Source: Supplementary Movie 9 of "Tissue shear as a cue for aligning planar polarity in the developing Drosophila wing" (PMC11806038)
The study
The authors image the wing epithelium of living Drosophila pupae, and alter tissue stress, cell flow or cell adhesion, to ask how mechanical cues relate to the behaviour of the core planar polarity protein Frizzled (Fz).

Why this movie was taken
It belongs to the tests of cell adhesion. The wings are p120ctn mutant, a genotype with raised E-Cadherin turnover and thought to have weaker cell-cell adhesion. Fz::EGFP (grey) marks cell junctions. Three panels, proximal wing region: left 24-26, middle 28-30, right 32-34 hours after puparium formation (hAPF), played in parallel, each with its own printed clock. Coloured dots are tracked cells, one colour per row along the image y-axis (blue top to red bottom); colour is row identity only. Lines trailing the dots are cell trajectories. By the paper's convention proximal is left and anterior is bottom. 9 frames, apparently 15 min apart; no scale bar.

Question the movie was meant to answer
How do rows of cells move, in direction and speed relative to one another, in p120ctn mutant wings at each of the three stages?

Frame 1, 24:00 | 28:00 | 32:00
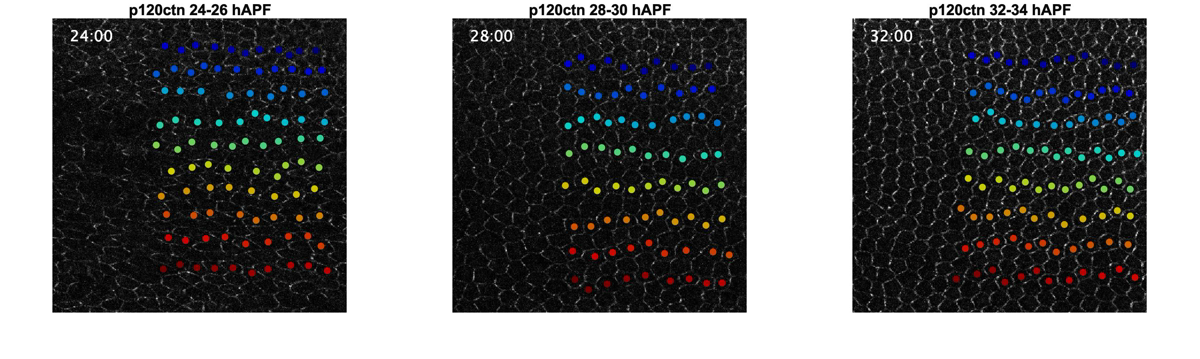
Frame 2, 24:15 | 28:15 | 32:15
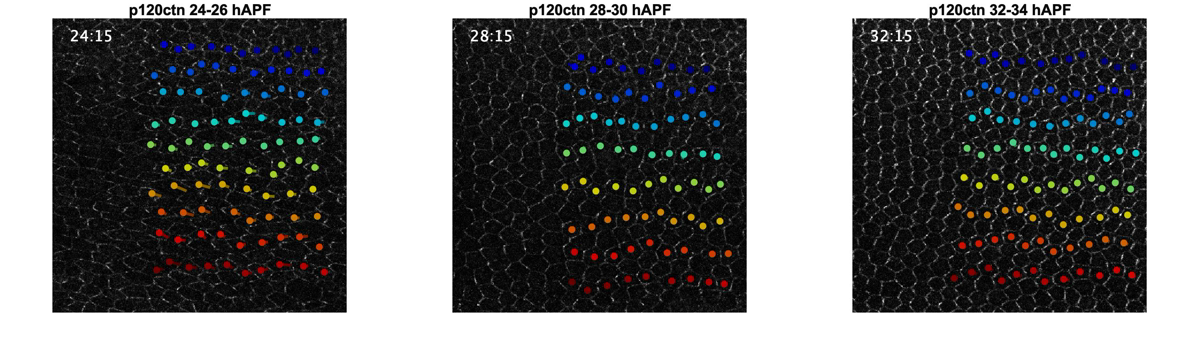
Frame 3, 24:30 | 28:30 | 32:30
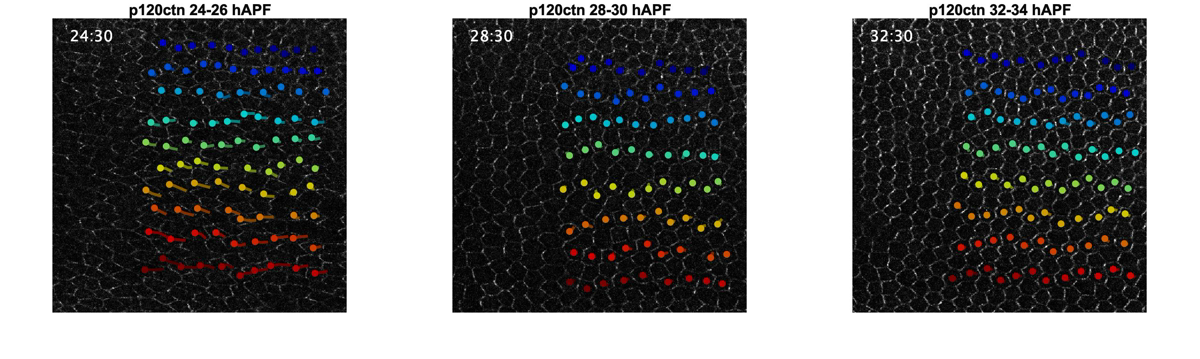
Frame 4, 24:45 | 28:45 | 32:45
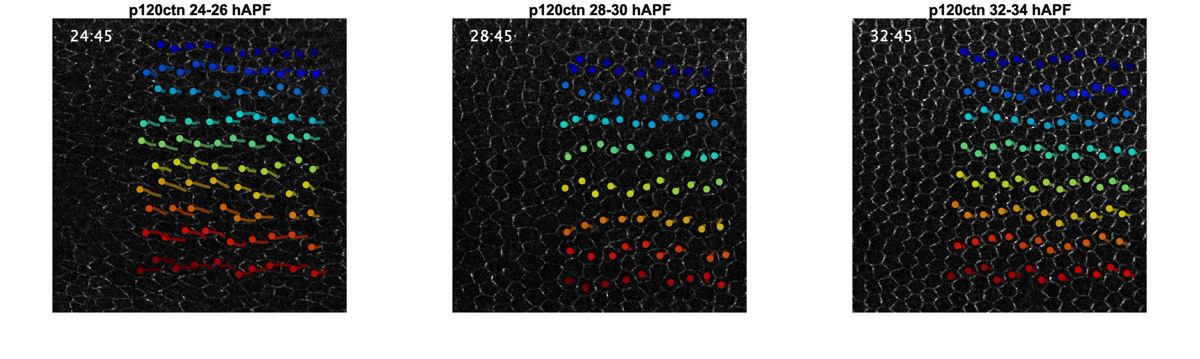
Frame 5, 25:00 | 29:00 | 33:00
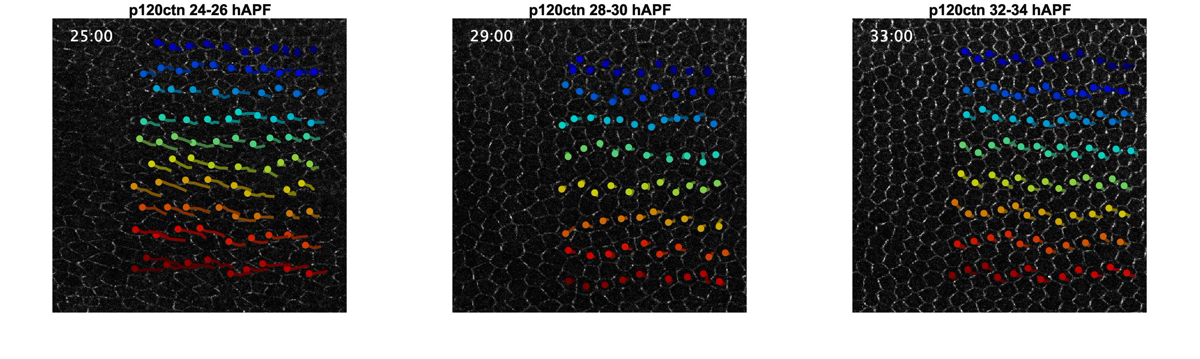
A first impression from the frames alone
Flow toward the hinge is nearly paused at 28-29 h, then restarts, so speed does not fall steadily with age. Seen: the 28 h tissue makes almost no net proximal movement until about 29:15, then creeps in every row, with its largest step last, totalling about 0.6 of a cell spacing. The 24 h wing moves up to nearly three spacings and the 32 h wing about 1.4. Established: hinge contraction is thought to drive proximal blade flow, with deformation continuing until about 32 h. According to the earlier notes, the companion wild-type movie shows 28-30 h rows still moving 1.5-3 spacings with shear. Inference: in the mutant the flow may stop early and a second, more rigid movement may follow. Faster E-Cadherin turnover could dissipate stress sooner, so that hinge pull no longer reaches this tissue at 28 h. Wing-to-wing staging, temperature or sample drift are strong alternatives, because each panel appears to be a separate recording.

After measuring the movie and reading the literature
One mutant wing barely moves at 28 hours
In one filmed p120ctn mutant fly wing the cells hardly move toward the hinge at 28-29 hours and then creep on, but this is one wing per age, the later movement is a whole-field slide with almost no sliding between cell rows, and the paper's own plot shows speed falling with age, so a true stop and restart is untested.

Limits first: the movie holds one p120ctn wing recording per age, without a fixed landmark, and no other p120ctn movie exists. Whether tissue flow truly stops and restarts cannot be tested here.

Cells in the pupal wing are carried toward the contracting hinge, and neighbouring rows slide past one another. The first reader saw a near-pause at 28 h and faster movement at 32 h. That is what the pixels show. Mean proximal displacement over two hours is 1.79, 0.60 and 1.30 cell spacings at 24, 28 and 32 h. At 28 h, 51 of 66 cells move less than 0.3 spacing in the first hour and 53 of 66 go faster in the second; the final step is largest on average but in only 32 of 66 cells. Image matching away from the dots agrees.

Absolute speed, however, mixes tissue deformation with displacement of the whole field. Sliding between rows, which does not, falls from 0.090 to 0.008 to 0.007 per hour, and does not return when the 28 h wing resumes moving. Small deformations remain at 28 and 32 h, so the sheet is near-rigid rather than rigid.

What produces the 28 h dip is open. Whole-field stalls can occur: the wild-type proximal 24 h panel stalls, reverses slightly and leaps while its shear persists in every step, and one wild-type panel was visibly repositioned. But that is 1 of 13 other panels. In the severed 32 h wing the field only wobbles by about a quarter spacing, which speaks against drift alone and leaves room for a real, hinge-dependent slide at 32 h. Staging or region may matter: the 28 h mutant cells resemble wild-type distal tissue in shape and movement, and others align wings by peak elongation because development can be delayed. None of 3 intact 28 h controls pauses; the severed one starts slowly, moving distally.

The paper weighs against a restart. Fig. 8a plots 32 h as slower than 28 h, the reverse of this movie, with nine bars against eight movie rows and reversed colours at 32 h, so it probably shows another wing. Fig. 8b, three wings per age, shows shear falling steadily and below wild type at 24 and 28 h. Weakened stress transmission is already the authors' surmise.

Verdict: seen, one slow 28 h wing and early loss of sliding; the latter is in the paper. Untested, the pause-restart sequence and its cause. A between-recording difference is most likely (about 0.7); a genuine second phase is possible (about 0.1). The movie-figure mismatch is worth noting.

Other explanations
1. True early stop, then a second near-rigid movement in p120ctn (first reader): about 0.12. For: shear and PD stretch at 28 h far below WT proximal 28 h (dux/dy -0.008 vs -0.112; dux/dx 0.007 vs 0.053; one wing each); 32 h slide absent in the severed wing. Against: Fig. 8a order reversed; 0 of 3 intact 28 h controls pause; different recordings.
2. Staging or region difference (28 h mutant field ahead of WT or more distal-like): about 0.35. For: gradient anisotropy -0.17 vs +0.05 in WT proximal 28 h and -0.18 in WT distal 28 h; kinematics near WT distal (0.50 spacings/h, no shear). Against: Fz polarity affects this measure; early rounding may itself be the mutant phenotype.
3. Stage or pupal drift: about 0.2. For: the WT 24 h and WT distal 24 h panels above; the 32 h mutant field's coherent alternate steps (0.63, 0.25, 0.69, 0.23, 1.04). Against: 1 of 13 other panels; severed 32 h wobble is small; no landmark test.
4. Ordinary wing-to-wing variation in speed: about 0.15; untestable with one wing per age.
5. Tracking or display error: under 0.05; dot-free motion agrees.
(2-4 are the group given 0.7; the remainder is unresolved.)

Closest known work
PMC11806038 (source; opened): nearest. Same experiment; reports low, falling p120ctn gradients and plots slow 28 h rows. Left as new: only the slow first hour then acceleration within one 28 h wing, and the 32 h panel being faster, which contradicts Fig. 8a.
PMC4574473 (Etournay 2015; passages opened): hinge-driven shear in WT, dumpy and severed wings to 32 hAPF; no p120ctn, and no pause in the passages read.
PMC10843330 (Piscitello-Gomez 2023; passages opened): delayed flies, so wings are aligned to peak cell elongation; supports the staging rival; core PCP mutants, not p120ctn.
Iyer 2019 (Curr Biol): not found by my search, not opened; known only through the source paper's citations. It could already contain late p120ctn flow data.
PMC7617321, PMC4760304: search openings only.

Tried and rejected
Drift as the sole cause (my first filing leaned on it and called the result an artefact): withdrawn. A whole-field stall is seen in 1 of 13 other panels, and the severed 32 h wing wobbles only about 0.26 spacing.
'Largest step last in every row' at cell level: only 32 of 66 cells.
A step pattern shared by the three mutant panels (export artefact): correlations -0.45, 0.60, -0.01; not consistent.
Tracking error: rejected by dot-free matching. Return of shear at the 28 h restart: not seen.
A position-only linker lost fast WT tracks (12 of 63); the colour-index linker kept 62 of 63.
Movie-to-figure px/h conversion is not relied on, as p120ctn pixel size is unstated.

